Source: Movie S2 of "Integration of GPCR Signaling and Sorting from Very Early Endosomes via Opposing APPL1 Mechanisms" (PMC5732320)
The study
The authors ask how the adaptor protein APPL1 affects trafficking and signalling of G-protein-coupled receptors, mainly the luteinizing hormone receptor (LHR), after hormone-induced internalization.

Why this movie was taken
It is the knockdown half of a pair with the control. HEK293 cells stably expressing SEP-LHR were treated with APPL1 siRNA, stimulated with LH (10 nM) and imaged live by TIR-FM, which shows mainly the membrane next to the coverslip. SEP is a pH-sensitive GFP on the extracellular end of the receptor: bright at the neutral pH of the cell surface, quenched inside acidic vesicles. Single grayscale panel. Imaging was for 1 min at 10 frames per second, about 5 min after LH, shown at 30 fps. No scale bar or clock.

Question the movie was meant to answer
With APPL1 depleted, does receptor return to the cell surface after LH, and how often, compared with control cells?

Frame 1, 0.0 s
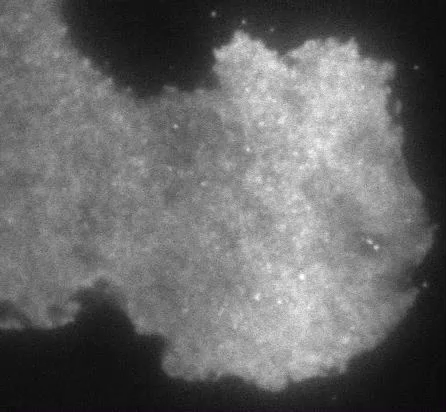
These HEK293 cells carry the LH receptor on their surface, with the pH-sensitive SEP tag facing outward. In other work, LH-bound receptor enters unusually small, pre-early endosomes (PMC3924264), many of which carry APPL1, and these vesicles return it to the plasma membrane. SEP dims if the vesicle interior is acidic and brightens when a fusion pore opens to neutral medium. A delivery should therefore switch on as a sudden spot, then spread and fade as receptors diffuse away. It need not spread at once: in the scramble control cells, clear deliveries appear within about 0.2 s, often stay compact for 1-3 s and only then dissolve into a halo. With APPL1 depleted, the question is whether such bursts still occur, and how often.

About five minutes into LH, plenty of receptor is still at the surface: SEP-LHR covers the whole adherent membrane out to its ruffled margins, so knockdown has not emptied the surface of receptor. The patchy brightness probably reflects uneven receptor density, membrane folding or closeness to the coverslip. A few compact puncta stand out, including a close pair near the free edge. They could be receptors clustered in coated pits, not yet acidified vesicles or fresh deliveries; one frame cannot separate these, so persistence will be the test.

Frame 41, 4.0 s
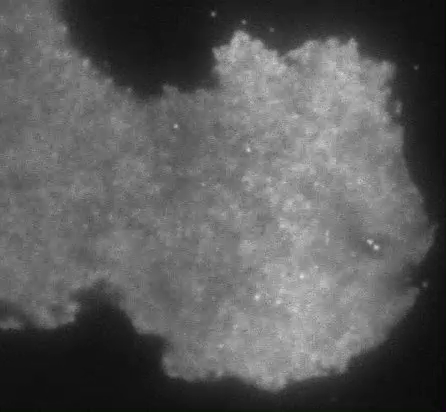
No receptor delivery stands out over these few seconds: no spot switches on and then spreads above the membrane's own flicker. The early surface is so rich in SEP-LHR that a burst like the brightest in control cells should only just stand out, and a weaker one would be lost. This stretch therefore says little about how often the knockdown cells recycle.

The persistence test now argues against the brightest puncta being fresh deliveries. The pair near the free edge and the isolated spots in the cell interior hold their positions throughout, whereas receptors released by full fusion should diffuse away. They are more likely receptors held in coated pits, which in other cells last tens of seconds, or docked vesicles that are still near neutral pH. Without a clathrin or endosome marker, I can't choose between these.

SEP-LHR dims across the whole adherent surface, by roughly a tenth near the margins and a sixth in the interior, while the cell margins stay put. That broad, rapid loss fits photobleaching better than internalization, which should remove receptor over minutes; control cells fade in the same pattern.

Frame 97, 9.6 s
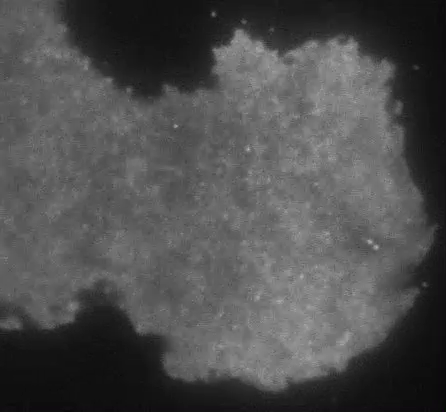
The knockdown cells still show no recognisable receptor delivery. Faint specks come and go in the SEP-LHR carpet, but none switches on well above the membrane flicker and then spreads. This fits infrequent recycling without APPL1, but the carpet is still rich enough to hide all but bright bursts, and only the control can show whether the rate has fallen.

Near the lower margin the cell holds an elongated, receptor-rich patch that was faintly present from the start. It is too large and lasting for a fusing vesicle, so it is probably a fold or a closely apposed bit of membrane.

The dimming continues, with about a fifth of the signal lost at the margins and nearly a third in the interior, while the cell edges hold still. This still favours photobleaching, which could also explain why some puncta in the lower part of the cell become harder to see; internalization and acidification there can't be excluded.

The close pair and two interior spots stay fixed. I earlier favoured coated pits or docked vesicles, but similar fixed spots lie on bare glass beyond the cells, and the pair sits in a receptor-poor patch, so some may be fluorescent material stuck under the cell.

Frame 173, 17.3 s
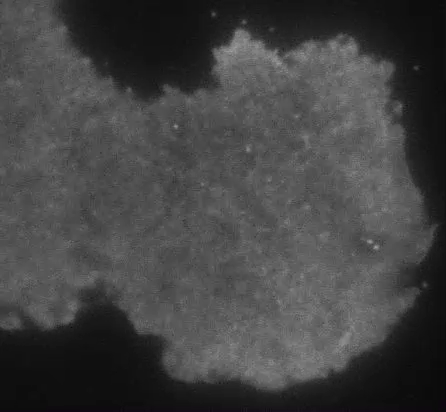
The APPL1-depleted cells still show no clear return of receptor to the surface: no SEP-LHR spot flares, spreads and fades. A faint streak in the upper part of the cell at 17.3 s lasts only about 0.2 s, too weak and too brief to call a fusion. Bright bursts should be getting easier to see as the surrounding surface dims, so their absence is modest evidence for a low rate; weak ones would still be missed.

One faint interior spot, a little below the brighter fixed one, seems to emerge, but it was already there near the start of the interval. The surrounding membrane has dimmed, unmasking it, so it is probably a stationary receptor cluster or stuck material.

Several puncta in the lower part of the cell lose contrast and some are now hard to find. Coated pits pinching off, with SEP then quenched by acidification, could do this. So could bleaching, if mobile receptor refills the carpet faster than it refills the puncta. The interior keeps fading faster than the margins while the cell outline barely changes, so bleaching remains the simpler reading of the general loss.

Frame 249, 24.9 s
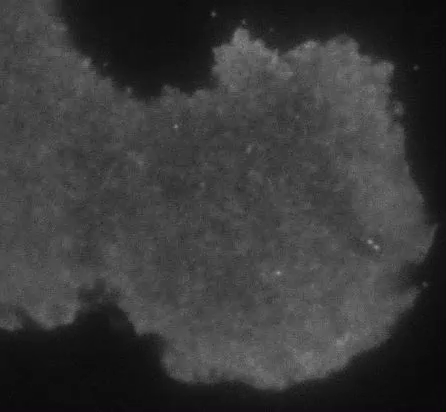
The APPL1-depleted cell now concentrates receptor at one site in the lower central membrane, its first candidate for return to the surface. A faint SEP-LHR streak emerges there from about 19 s. From 22.3 s one end of it brightens over about a second, peaks at 23-23.6 s, and falls back close to its earlier level by about 24.5 s. A vesicle or tubule opening to neutral medium and releasing receptor could do this, and the membrane just around it does brighten by about a tenth. But the rise is slower than the near-instant switch-on of deliveries in control cells, it happens on a structure already present, and no halo travels outward. A still-fluorescent tubule moving toward the coverslip, or receptor gathering within it, fits at least as well.

If it is a delivery, knockdown has not abolished recycling; one event cannot give a rate.

The close pair and the fixed interior spots hold their position and contrast. Close to the lower notch, a faint lobe of membrane begins to reach over bare glass at about 23.5-24 s. The whole surface keeps fading behind an otherwise stable outline, still best explained by bleaching.

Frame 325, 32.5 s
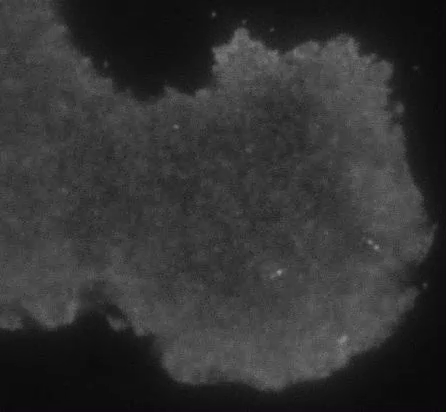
The APPL1-depleted cell keeps receptor concentrated at the earlier candidate site instead of dispersing it, so I now doubt that event was a full-fusion delivery. The SEP-LHR spot persists for the whole interval with a curved tail from about 25.5 s. The tail is most extended around 28 s, then shortens and loosens as the spot brightens. This suits a tubule or membrane fold moving in and out of the TIR field, with SEP at near-neutral pH. A tubular carrier whose pore stays open is possible, but no receptor visibly spreads from it.

The elongated patch close to the lower margin, present since the first frame, continues to stand out and becomes more compact by 31-32.5 s. Its long life without a spreading cloud fits a fold or ruffle better than repeated deliveries. In the nearby marginal notch the faint lobe that appeared at about 24 s brightens and settles against the glass, so this edge of the cell is advancing.

No isolated spot switches on and spreads. By now the dimmer surface should reveal a burst as bright as typical control ones, so this absence carries more weight than the earlier stretches. The general dimming still looks like bleaching.

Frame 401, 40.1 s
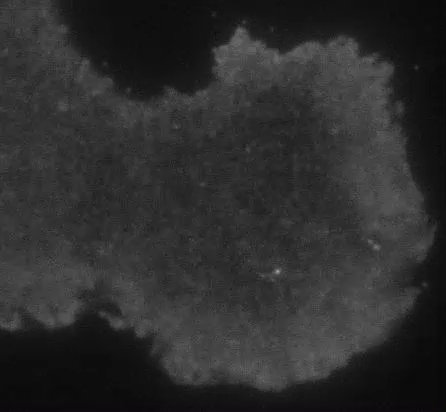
The APPL1-depleted cell loses the elongated receptor patch near its lower margin after holding it for more than 33 s. It widens at about 33.8-34.3 s, its core drops to a third by 34.6 s, and a diffuse glow toward the edge lingers briefly. Widening before loss suits receptor spreading into nearby membrane, as after fusion, but a fold flattening against the membrane or lifting out of the TIR field would look much the same. Its size and long life favour the fold.

The central structure keeps its receptor and concentrates it. Its head stays near its place and brightens by about a quarter above the local membrane between 36 and 40 s, although everything around it dims, while the tail becomes a fine streak. Receptor is probably moving from the tail into the head, or the head is settling closer to the coverslip. Some 16 s of persistence argues further against a single full-fusion delivery; a tethered tubule or membrane invagination open to neutral medium is more likely.

The upper interior spots and the close pair hold their contrast, which gives no sign of uptake there. No isolated delivery is clear, and the general dimming continues as before.

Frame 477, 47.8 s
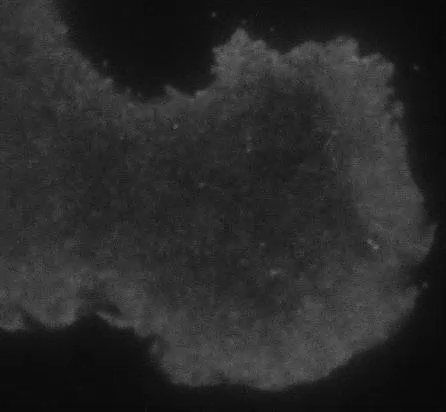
The APPL1-depleted cell now returns receptor to its surface in the clearest delivery so far. At 46.4 s a SEP-LHR spot switches on within about 0.2 s just above the fixed spot in the upper interior, where nothing stood before. It stays compact for about a second. From 47.3 s its centre falls while the membrane around it brightens by over a tenth, as receptors leaving an open vesicle would do; it is still fading at 47.8 s. Control deliveries have the same abrupt start, pause and spread. The fixed spot beneath stays. At 47.3-47.5 s another compact spot switches on between the central structure and this pair, and has not yet spread. Knockdown has therefore not abolished recycling.

The central structure also opens out. Its head is bright until about 44.8 s, drifts along its own axis, and within about half a second becomes a dimmer curved streak. The total signal around it hardly changes in that step, so receptor seems to redistribute along a tubule or nearby membrane; scission with acidification should instead remove signal. It then thins further and is faint at 47.8 s.

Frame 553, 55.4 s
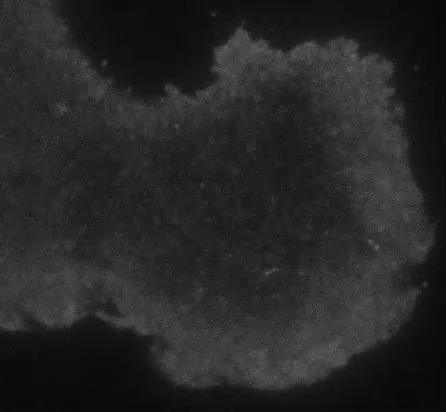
The APPL1-depleted cell completes a second receptor delivery. The spot that switched on at 47.4 s, above the central structure, stays compact for about 1.2 s, brightens briefly at 48.6 s, then loses its centre as the surrounding SEP-LHR rises, and is gone by 49.2 s. That pause and sudden spread fit a fusion pore widening. The first spot, in the upper interior, also finishes dispersing by about 49 s, leaving the fixed spot below it. A third, weaker spot switches on at 53.9 s in the upper membrane near the broad neighbouring region; it widens at 54.6-54.8 s and fades, making a probable small delivery.

The central structure almost vanishes by 50.3 s. A spot returns by about 51 s, displaced toward the end away from the close pair, and by 52.9-55.4 s it is again a streak with that end brighter. A tubule or fold moving within the TIR field is likely, although a second carrier arriving there would look similar.

In the neighbouring broad region, a spot that has been faintly visible for more than 10 s grows clearer from 51 s. Slow growth and persistence fit receptors clustering in a pit or a docked near-neutral vesicle. The general dimming continues.

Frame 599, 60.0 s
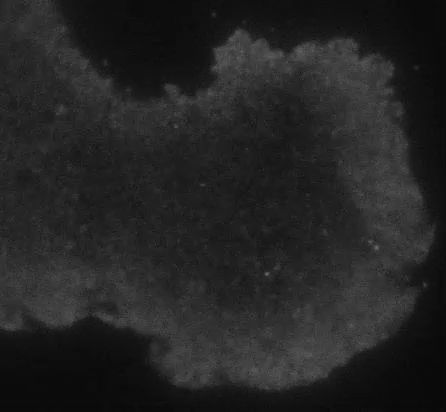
The APPL1-depleted cell ends the minute with its central structure still holding receptor, but divided. The SEP-LHR streak is continuous until about 57 s, then a gap opens, and from 58.5 s a compact bright spot and a shorter, fading fragment lie where one tubule ran. The tubule may be breaking into vesicles, or its middle may have lifted out of the TIR field. No receptor cloud spreads from it, so this is not evidence of delivery.

In the neighbouring broad region, the slowly grown spot dims briefly around 57 s yet persists, still better explained by a coated pit or docked near-neutral vesicle than by full fusion. A faint spot in the receptor-poor interior lasts about 1.4 s from 55 s, too weak to call.

The close pair stays fixed, and no clear new delivery occurs in these last seconds. Over the minute the knockdown cells made two clear deliveries and one weaker one, all after 46 s. The control movie shows about fourteen by the same rule over a somewhat larger membrane area, so recycling persists but appears roughly fourfold rarer. One field of each cannot prove it.

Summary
HEK293 cells carry LHR on their surface. LH drives it into small endosomes, from which it can return by vesicle fusion; SEP reports that as a spot that switches on, may pause, then spreads and fades. About five minutes into LH, the APPL1-depleted cells still hold abundant surface receptor. For the first 20 s mainly fixed puncta stand out, some perhaps material stuck to the glass, on a carpet bright enough to hide weak events. From about 19 s a streak forms in the lower central membrane; it brightens, grows a tail, concentrates receptor in its head until about 44 s, opens into a curved streak at 45 s, almost vanishes by 50.3 s, returns, and is split in two by 60.0 s, so a tubule or fold is likelier than full fusion. A patch near the lower margin, present from the start, widens and is lost at about 34.5 s. Two clear deliveries occur, at 46.4 s and 47.4 s, and a weaker one at 53.9 s. SEP-LHR dims throughout, mainly through bleaching I think, more in the interior than at the margins. Most of the outline holds, though membrane fills the lower notch from about 24 s.

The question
Yes, receptor still returns after APPL1 depletion, but less often in this pair of movies. By the same rule (a spot that switches on fast, away from edges, then fades with brightening around it), the knockdown field shows three events in the minute and the scramble control about fourteen, over an area about a quarter larger: roughly a fourfold difference per area. Between 20 and 46 s the control makes about seven and the knockdown no clear one. This fits APPL1 promoting recycling; for the related FSH receptor, loss of APPL1 also inhibited FSH-induced recycling (PMC7734412). Limits: one field per condition, weak events lost early in the bright carpet, uncertain real timing, my own threshold, and knockdown not shown here. Counts across many cells are needed.

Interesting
1. Deliveries in both conditions often stay compact for 1-3 s before they spread, instead of dispersing at once. The fusion pore may stay narrow, or receptor may be held at the site; in neurons, persistent receptor insertions close and reopen their pores (PMC4217495). The pause is clear in the control and in the two strong knockdown events; its cause is a guess. Test with rapid pH switches during the pause, and a lumenal cargo.

2. The central structure's bright end changes sides: it lies at the end nearer the close pair until about 40 s and at the opposite end from 51 s. Receptor may move along a tubule, or different parts may enter the TIR field. When the head opened at 45 s the local total hardly changed, which favours redistribution at that step. Control cells also carry lasting receptor-rich streaks, so such structures need not result from knockdown. Test with a pH switch and tubule and clathrin markers.

3. The cell keeps more SEP-LHR at its margins than in its interior: by 60.0 s about half remains near the edge and under a fifth in the centre. Control cells show the same gradient (about 70% and 30%), so APPL1 loss is probably not its cause. Unbleached receptor may diffuse in from upper membrane outside the TIR field, or illumination may be stronger centrally. Test with intermittent illumination and a bleached surface protein that does not internalize.

